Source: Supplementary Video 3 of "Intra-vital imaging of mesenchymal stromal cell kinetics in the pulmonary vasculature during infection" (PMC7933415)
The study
The authors infuse fluorescently labelled mesenchymal stromal cells (MSCs) intravenously into anaesthetised, ventilated C57BL/6 mice, either healthy or with E. coli pneumonia, and film the surface of the intact right lung through a sealed window in the chest wall.

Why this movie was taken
It is one of two recordings (Videos 3 and 4) of the first pass of MSCs through the lung microcirculation. The caption does not say which is healthy and which is infected; by figure order this one may be the healthy lung, but that is unsure. It is a single-panel greyscale widefield fluorescence view (excitation 495 nm). MSCs carry the dye CFSE and should appear bright; the dimmer tissue background is not described. 5 × 10^5 cells were given as a bolus through a jugular catheter. The paper's recordings were analysed at 25 frames per second; this file has repeated frames, so its real timing is uncertain. No clock or scale bar is visible in the supplied frames.

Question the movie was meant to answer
How do MSCs behave in the small vessels of the lung during their first passage after infusion?

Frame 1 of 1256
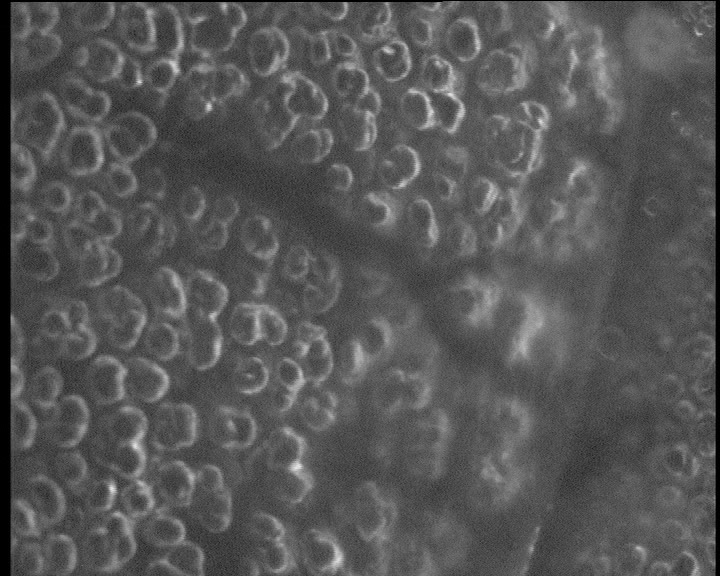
This is the surface of a living, ventilated lung, where air-filled alveoli lie just under the pleura. Their thin walls appear as closely packed rings, some sharing a septum, probably made visible by tissue autofluorescence, with the rims sharpened by light bending where air meets tissue. In the lung generally, these septa carry a dense capillary mesh fed by arterioles and drained by venules, so blood passes within about a micrometre of air. The dark band running obliquely between the alveoli is probably a larger vessel, its blood absorbing light and not fluorescing; whether it is an arteriole or a venule cannot be told without seeing flow. The dark strip along the other side of the field could be another vessel or a lobe margin.

Blood from the jugular vein passes through the right heart to the lung, making this the first capillary bed the infused MSCs meet. Suspended MSCs are typically 15–20 µm across, against roughly 5–10 µm for the capillaries, so the test is whether they lodge, squeeze through or deform.

No cell is clearly identifiable as a CFSE-labelled MSC yet; the few brighter spots sit on alveolar walls. The alveoli look open and aerated, which fits a healthy lung but does not exclude infection. Probably the bolus has not yet arrived.

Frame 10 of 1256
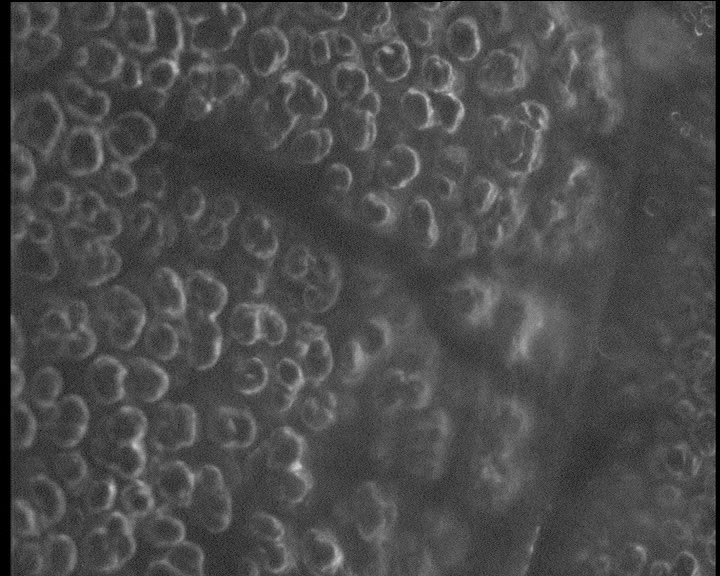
No MSC has arrived yet: no bright cell-sized body enters the dark channel between the alveoli or appears in the septa. The brighter spots keep their places on the alveolar walls and move with them, which supports reading them as tissue, though an already lodged cell would also stay put.

The lung shifts slightly sideways, softens in focus and then returns to nearly its starting position, with neighbouring alveoli keeping their arrangement. A brief push from the heartbeat or a ventilator stroke probably moves the tissue as a block; with the timing uncertain, the two cannot be separated. The alveoli show no lasting change in size or shape, so there is no sign of collapse or marked inflation here.

Blood may well be flowing, but unlabelled red cells give no resolvable signal, so the vessel's flow direction remains unknown until a labelled cell passes.

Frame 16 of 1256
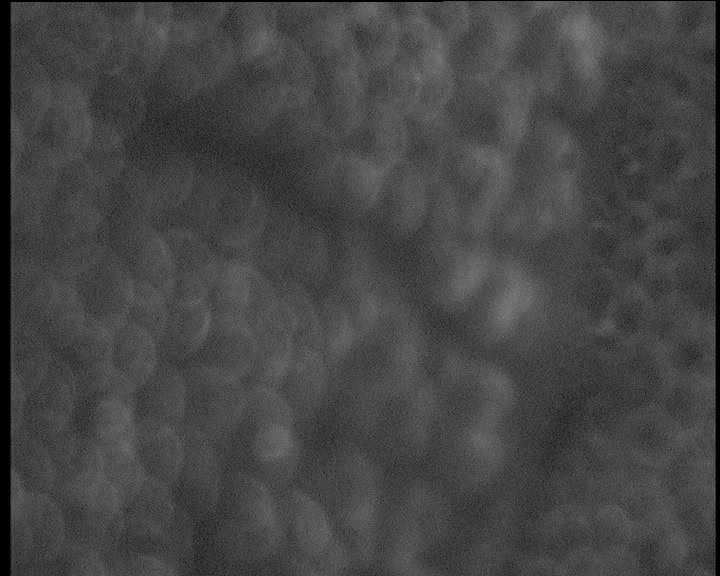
The ventilated lung moves abruptly out of the focal plane, most likely as a ventilator stroke changes its volume and pushes or draws the pleura along the viewing axis. The alveoli lose their crisp rims almost at once, while the large dark channel and the brighter tissue patches beside it shift together by a small amount. This displacement is larger than the earlier one and favours ventilation over a heartbeat, though a strong cardiac push is not excluded. Whether this is inflation or deflation cannot be read: the alveoli look broader and overlapping, but defocus alone would do that, so it is not evidence that they have expanded.

No MSC can be identified. The soft bright patches match wall regions already present before the movement, so they are not newly arrived cells. In lungs generally, inflation also stretches the septa and narrows their capillaries, so breathing could affect how MSCs pass, but that is not visible here.

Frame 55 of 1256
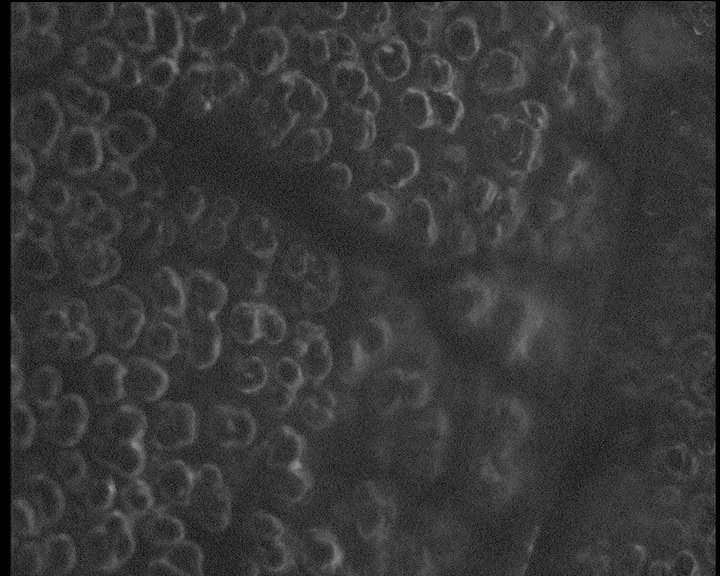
The lung recoils from the large displacement, its alveoli sharp again by frame 22, and then makes two more excursions just as deep, losing all septal rims around frames 31 and 46. Each time the alveoli return to nearly their earlier size and arrangement, so the movement is reversible, with no lasting collapse or overinflation. Three matching excursions about 15 frames apart point to a machine-paced rhythm, the ventilator, and not to scattered disturbances; heartbeats in a mouse would be several times faster.

Across the dark strip, the alveoli behave differently: they smear into oblique streaks, as at frame 43, while those on the near side mainly soften. During the deep displacements, too, they keep more detail than their neighbours. This favours the strip being a lobe margin or fissure rather than a vessel, with a second lobe probably sliding semi-independently; a straight, edge-like line beside it fits.

The oblique channel within the main lobe still carries no identifiable MSC. The bright spots at septal junctions reappear in place, so they remain best explained as tissue, and first passage has not visibly begun.

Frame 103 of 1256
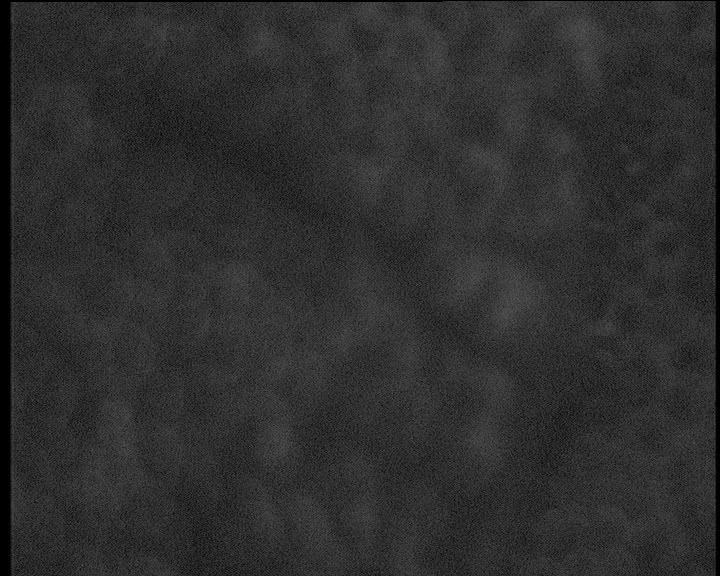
The lung leaves the focal plane four times, around frames 58–61, 73, 88 and 103, and recovers between, with the same alveoli returning in the same arrangement and at much the same size. The excursions come about every 14.4 frames without a calmer stretch, as strokes of a ventilator at a fixed rate would. If the recording plays at the paper's 25 frames per second, that is roughly 104 strokes per minute, a plausible setting for a mouse, though the file's timing is uncertain. The lung shows no progressive inflation or collapse.

Across the dark strip, small rings stay faintly resolved while the main lobe's alveoli lose their walls, further supporting a fissure between two lobes that move differently. The oblique channel keeps its course through each excursion, as a fixed anatomical structure should.

The whole field has dimmed by nearly half since the start, channel and alveoli alike, so this is probably bleaching or a camera adjustment and not a tissue response.

No MSC is identifiable. The broad bright patches beside the channel sharpen back into the same septa, so they are not arrivals. A dim or passing cell could be missed while the lung is out of focus.

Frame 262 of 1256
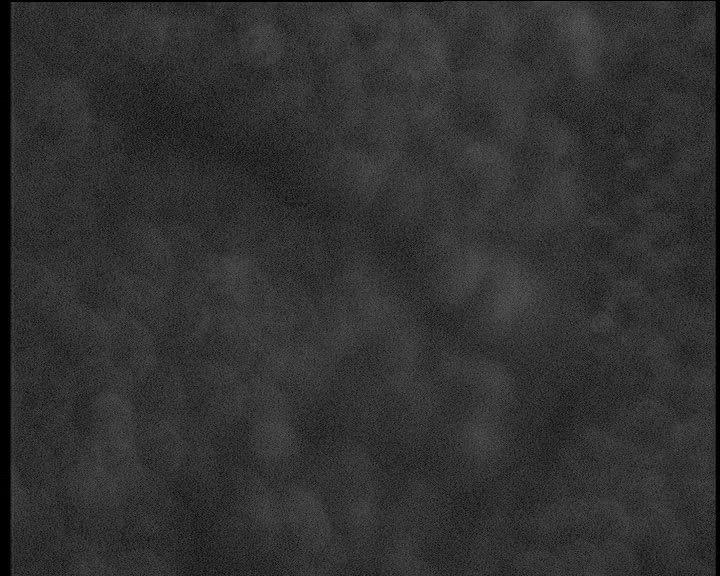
The lung keeps cycling between one resting position and a displaced, defocused one about every 14.4 frames, close to eleven times here, strengthening the reading of ventilator-driven tidal movement. The alveoli smear obliquely around frame 129, resolve into the same rings at 156 and 183, then soften and vanish again by 262. Neighbours, shared septa and ring sizes match between the sharp moments, so the airspaces are staying open without visible collapse or flooding. The rhythm holds steady throughout, as a machine-set rate would and a heartbeat or spontaneous breathing probably would not.

Across the dark strip, alveoli hold their detail around frame 209 while the main lobe is already softening, and they are still faintly resolved at 262. The two surfaces therefore probably sit at different depths; a fissure still fits, though one sloping lobe surface could do the same.

No MSC is identifiable in the channel or septa, either passing or lodged. The brightest junctions return at fixed septal positions, as tissue would. First passage is still not evident, although a faint, brief transit during defocus could be missed.

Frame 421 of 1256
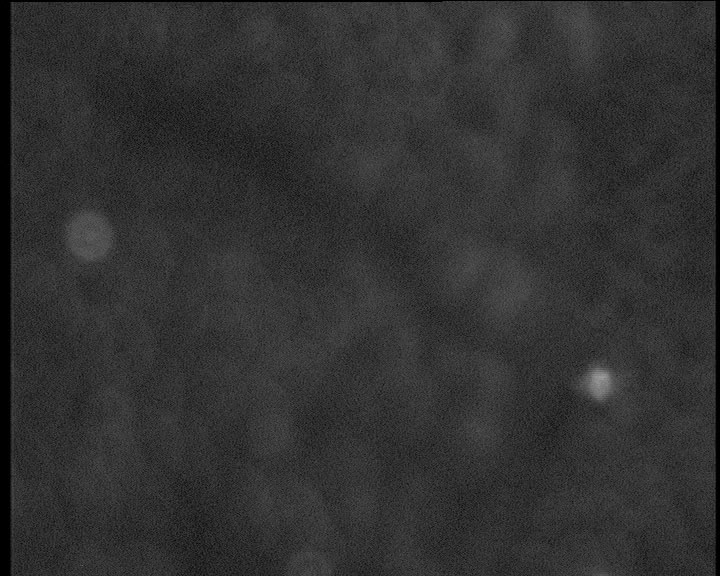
First passage has begun, and one MSC is caught arriving. A dim, compact CFSE spot appears on an alveolar rim of the main lobe between frames 256 and 268 and stays. A brighter MSC lodges beside the far-side alveoli between 310 and 313. Then a third enters between 343 and 346 at the margin of the oblique channel, crosses about five cell widths of tissue by 352, and stops among the main lobe's alveoli. Over the next twelve frames or so it settles roughly half a cell width further and then holds. If 25 frames per second applies, it was carried in within about a quarter of a second, so blood flow delivered it and the halt was abrupt. Its start beside the channel suggests a branch of that vessel fed the site.

Probably each MSC is wedged in a small precapillary vessel or capillary, though adhesion could contribute. Not every labelled body stops: a dim one lies in the channel at 373, is still there at 376, and is gone by 379. It could be an MSC or a fragment passing through or sinking deeper. This supports the channel being a perfused vessel.

The main-lobe MSC widens into a disc as the lung leaves focus while the far-side one stays compact, supporting different surface depths. Faint discs at the field's edge in displaced phases from about 334 are probably further MSCs.

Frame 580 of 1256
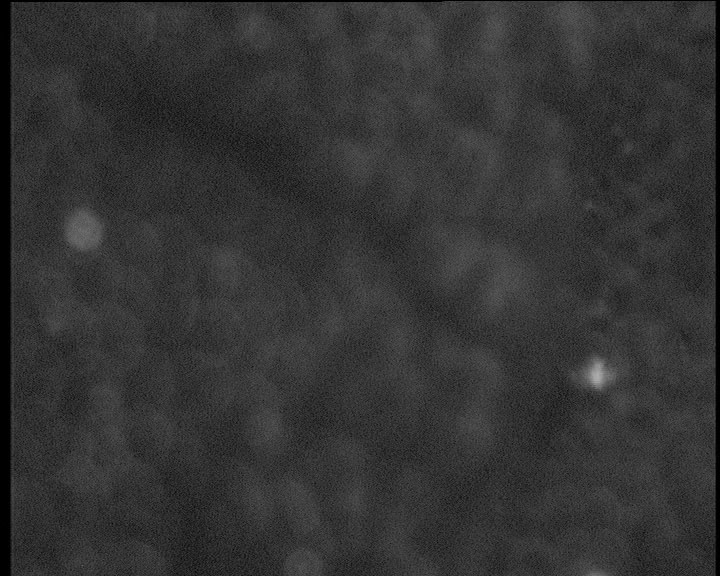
The MSCs that arrived earlier stay lodged while the lung goes through about eleven ventilator cycles, so ventilation is not dislodging them. Each keeps its place among the same alveoli whenever the tissue sharpens, as around frames 474–527, and each is carried with the tissue as it moves away again. No rolling, creeping or onward passage of these cells shows. Firm wedging in a vessel narrower than the cell is the likeliest cause, though adhesion could look the same.

A new CFSE signal builds up near the main-lobe MSC. From about frame 487 a diffuse, speckled glow appears among septa that were dark until then, and it is stronger by 562. Nearby alveoli do not brighten, so this is labelled material and not tissue. Probably one or more MSCs have lodged deeper, their light scattered by the alveoli above; the gradual rise could be more cells collecting or one edging nearer the surface.

Both known cells stretch obliquely at 447 and 553, but neighbouring alveoli smear the same way, so this is motion blur. The main-lobe cell resolves into several bright points as its alveoli become sharper, probably its light split by air–tissue surfaces, though fragmentation is not excluded.

The faint discs at the field's edge return in displaced phases, as retained MSCs would, and leave view when the lung shifts back.

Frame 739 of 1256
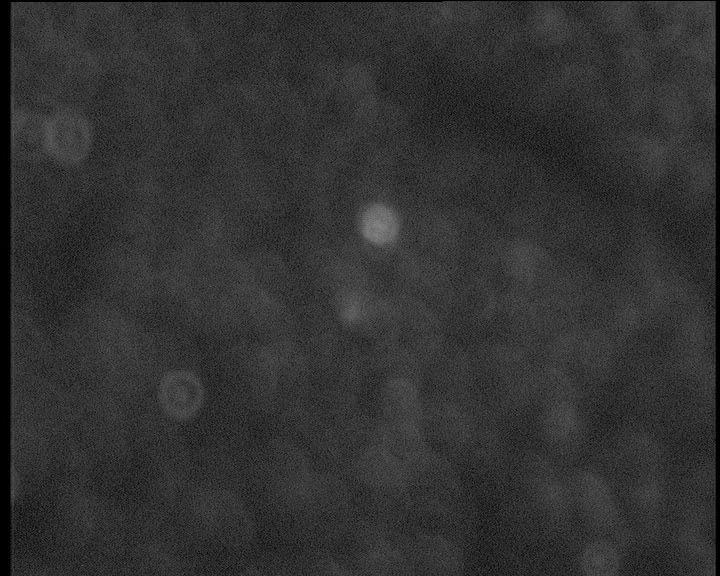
The lung keeps holding its arrested MSCs, and a neighbouring region of the main lobe comes into view carrying more of them. While the alveoli are sharp (frames 633–659) the first main-lobe MSC sits at its usual septal site. From about frame 664 the whole surface slides sideways much further than in the ventilator strokes, probably because the operator moved the field. That MSC is not migrating: the oblique channel and the surrounding alveoli shift equally with it.

A compact single body enters with the newly exposed tissue, sharp at 691, and a close pair follows by 733. These are additional MSCs; the rings they become at 739 are defocus and not cell structure. The single cell keeps its spacing from the known MSC between 691 and 733 to within a small fraction of a cell width, as a lodged cell would, but its arrival time is unknown.

The diffuse, speckled glow beside the known MSC strengthens until about frame 600–630 and then holds. Because it was absent before about frame 487, it is CFSE signal, most likely one or more MSCs lodged deeper under the alveoli. No transit through the channel is visible.

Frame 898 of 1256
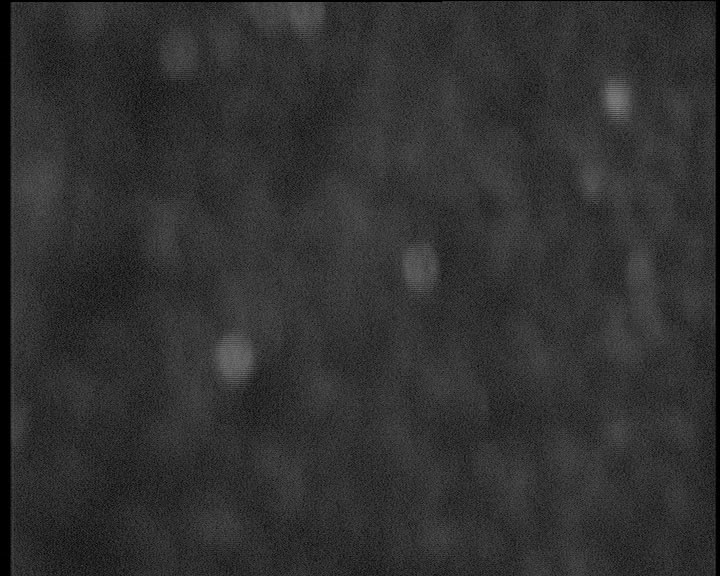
This lung region is holding a scattered group of arrested MSCs, with no exchange or onward movement. As the field shifts again and the alveoli sharpen by frame 763, the ring-shaped bodies resolve into compact, cell-sized MSCs, confirming that the rings were defocus. Besides the first main-lobe MSC there are now a close pair, a single cell near it and two others. Some entered view with the tissue, so their arrival times are unknown.

All six keep their mutual spacing from 763 to 889 to within about an eighth of a cell width, through some nine ventilator strokes, then are carried together out of focus by 898, so the displacement belongs to the tissue or field and the cells stay firmly held. Their matching elongation in moving frames is motion blur. The close pair may have lodged in neighbouring branches of one feeding vessel, but no vessel is resolved there.

When sharp, the first MSC again breaks into points while the others stay compact. Local refraction remains possible, but fragmentation or a small cluster deserves more weight. The glow beside it still looks speckled among sharp septa and forms a soft spot when they blur, as light from a deeper labelled cell scattered by overlying alveoli would. Surrounding alveoli remain open.

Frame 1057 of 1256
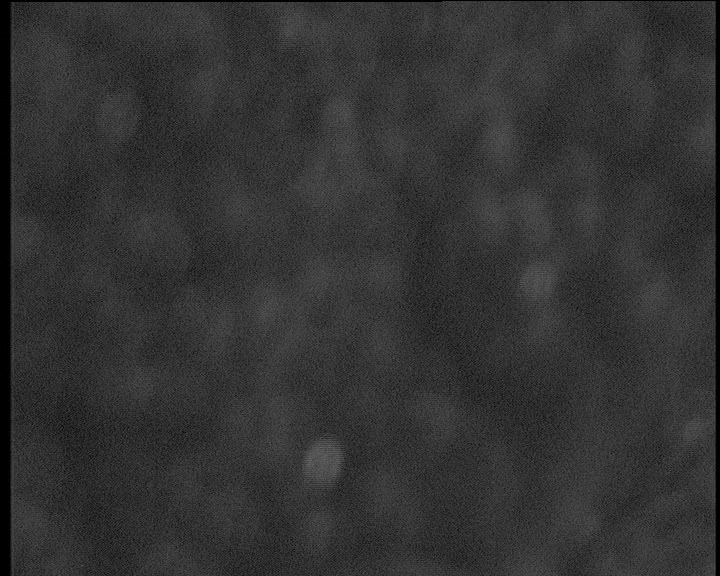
The MSCs stay arrested across a wider stretch of lung, so retention is not confined to the sites first seen. While the field travels over the main lobe, the MSCs resolve as separate, compact bodies among sharp alveoli, and several can be followed from 904 to 1054 with unchanged spacing. None of these rolls or creeps between neighbours. Most entered view with the tissue, so they are not evidence of a second wave. Their scatter suggests the bolus was spread through many small vessels, each probably trapping one or a few cells.

One labelled body behaves differently. At 1009–1012 it shows in the dark band beside the alveoli, moving relative to the lodged MSC nearby, and it is not at that site by 1015–1024. Probably it is carried onward in a larger vessel, so some labelled cells or fragments still circulate; sinking out of focus is possible.

Around 977–1004, the lung also shows smooth, rounded patches without alveolar rings, moving with the surrounding tissue. They could be larger or deeper structures, or locally airless or fluid-filled lung; they do not settle whether this lung is infected.

A broad striated band and very bright patch at 1031 are unidentified and too large to call an MSC. At 1057 defocus leaves a few dim discs, but their spacing matches MSCs sharp at 1054, so they are the same retained cells.

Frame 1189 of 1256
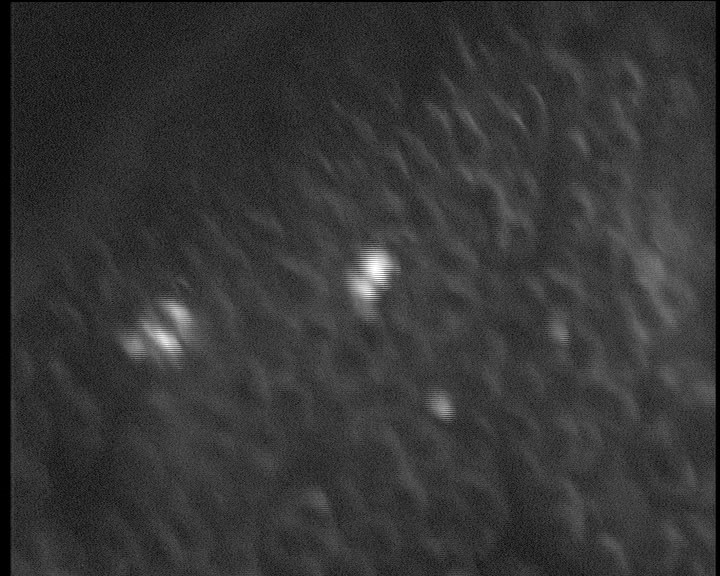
The lung's first-seen MSC is still at its site when the field returns to it, between about frames 1060 and 1114. It sits beside the same channel, with the same speckled glow next to it, and its distance from the single cell first met at 691 is unchanged at 1108. At 25 frames per second it has been held for roughly 30 seconds, through about fifty ventilator strokes.

The field then moves on to tissue not shown before. There a close pair, a round single cell and a smaller, narrow body keep the same mutual spacing from frame 1123 to 1189, whether sharp, reduced to discs at 1145 or smeared by motion at 1189. None rolls or advances, so the vessels' grip outlasts the mechanical disturbance; their arrival times are unknown. A brighter cluster with a diffuse halo also keeps its place relative to them; it probably contains several MSCs at different depths, though scattered light could enlarge it.

The narrow body is elongated even when neighbouring cells look round, so it is not motion blur. It could be an MSC moulded into a capillary, a fragment, or a partly hidden cell.

Beyond the dark strip, another probable MSC is sharp at 1145 while the main lobe is blurred, then dim when that lobe sharpens. The two surfaces therefore lie at different depths, supporting a lobe margin or fissure there.

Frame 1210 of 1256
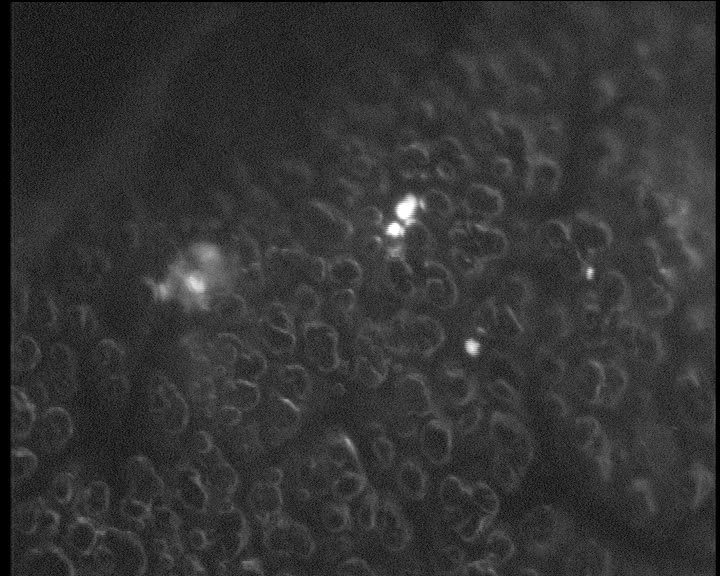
The arrested MSCs stay gripped through another tissue displacement, none rolling, creeping or leaving. The lung holds nearly still while sharp (frames 1193–1199), softens at 1203, is swept sideways at 1207 and is sharp again by 1210 in a shifted position. The close pair, round single cell, narrow body and halo-bearing cluster all travel together with unchanged spacing, so the movement is the lung's or the field's.

With the alveoli crisp, the pair and the single cell show as compact bodies wedged between neighbouring rings, where septal vessels run. The narrow body returns to the same slender shape, so it is stable, but a moulded cell and a fragment remain equally possible.

The cluster behaves oppositely: it separates best into about three bodies when the alveoli blur (1189, 1203) and becomes hazy when they sharpen. It therefore probably lies at another depth, perhaps as several MSCs lodged together in a deeper small arteriole, though no vessel is resolved. The surrounding alveoli stay open.

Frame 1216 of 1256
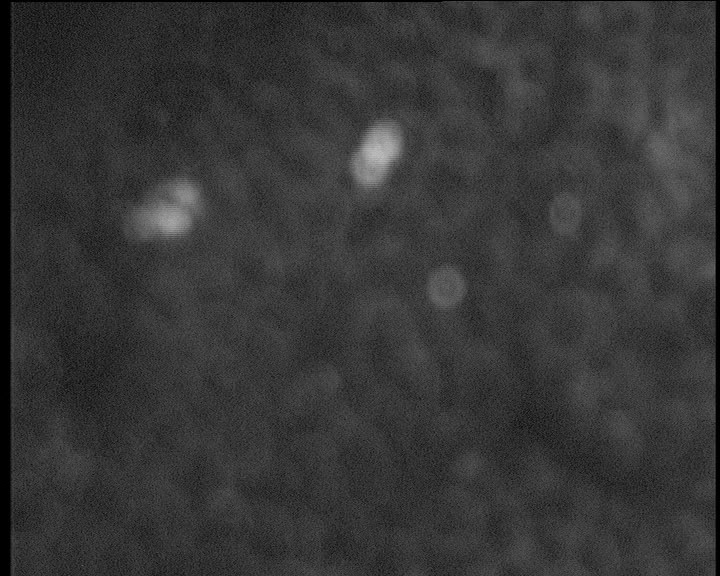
The lung makes another fast excursion, most likely a ventilator stroke, and the arrested MSCs ride it without slipping. The tissue smears obliquely at 1212 with little net shift, is displaced and far out of focus by 1215, and holds there at 1216. The close pair, round single cell, narrow body and cluster all move by nearly the same distance, so their anchoring outlasts this stroke too. Their spacing barely changes, which suggests the surface shifts largely as a block with little sideways stretch.

Defocus spreads the narrow body and the single cell into similar discs, so they probably lie at similar depths, but the narrow body's disc is fainter. It therefore seems to give less CFSE light in total, which leans towards a fragment or partly hidden cell over a whole moulded MSC, although dye uptake varies between cells.

The cluster again separates into two or three bodies while the alveoli vanish, supporting several MSCs lodged at another depth.

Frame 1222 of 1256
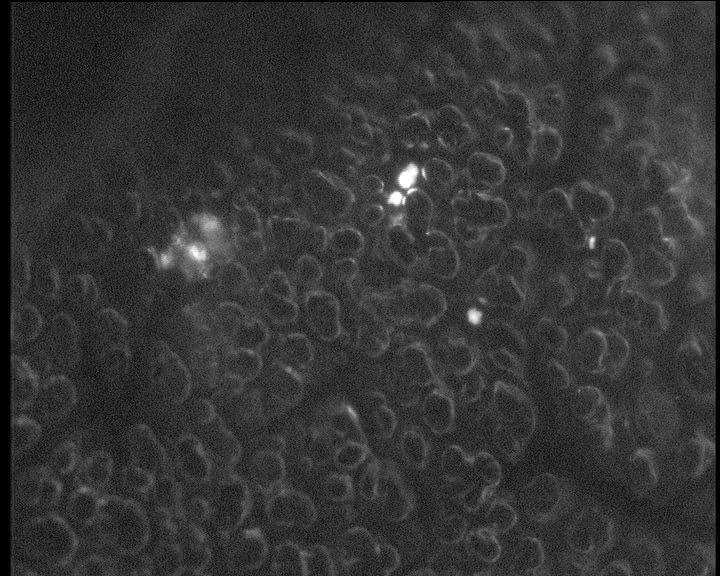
The lung comes back from its excursion with the MSCs still in their vessels. The alveoli are already recognisable at 1218, though smeared, and are crisp and almost still by 1221–1222: a quick return followed by a pause, as ventilator strokes would give. The close pair, single cell, narrow body and cluster shift together by nearly the same amount, so none has advanced through the capillary bed. Open alveolar rings surround them, with no visible collapse.

Thin crescents beside the pair follow neighbouring alveolar rims, so they are probably CFSE light bent at the air–tissue surface. A dimmer patch next to the pair could be a deeper MSC or scattered light.

The cluster now shows about three bright cores within its haze while the alveoli are sharp. This supports several MSCs lodged together but weakens my earlier claim that they lie at a clearly different depth; overlying alveoli scattering their light may explain much of the haze.

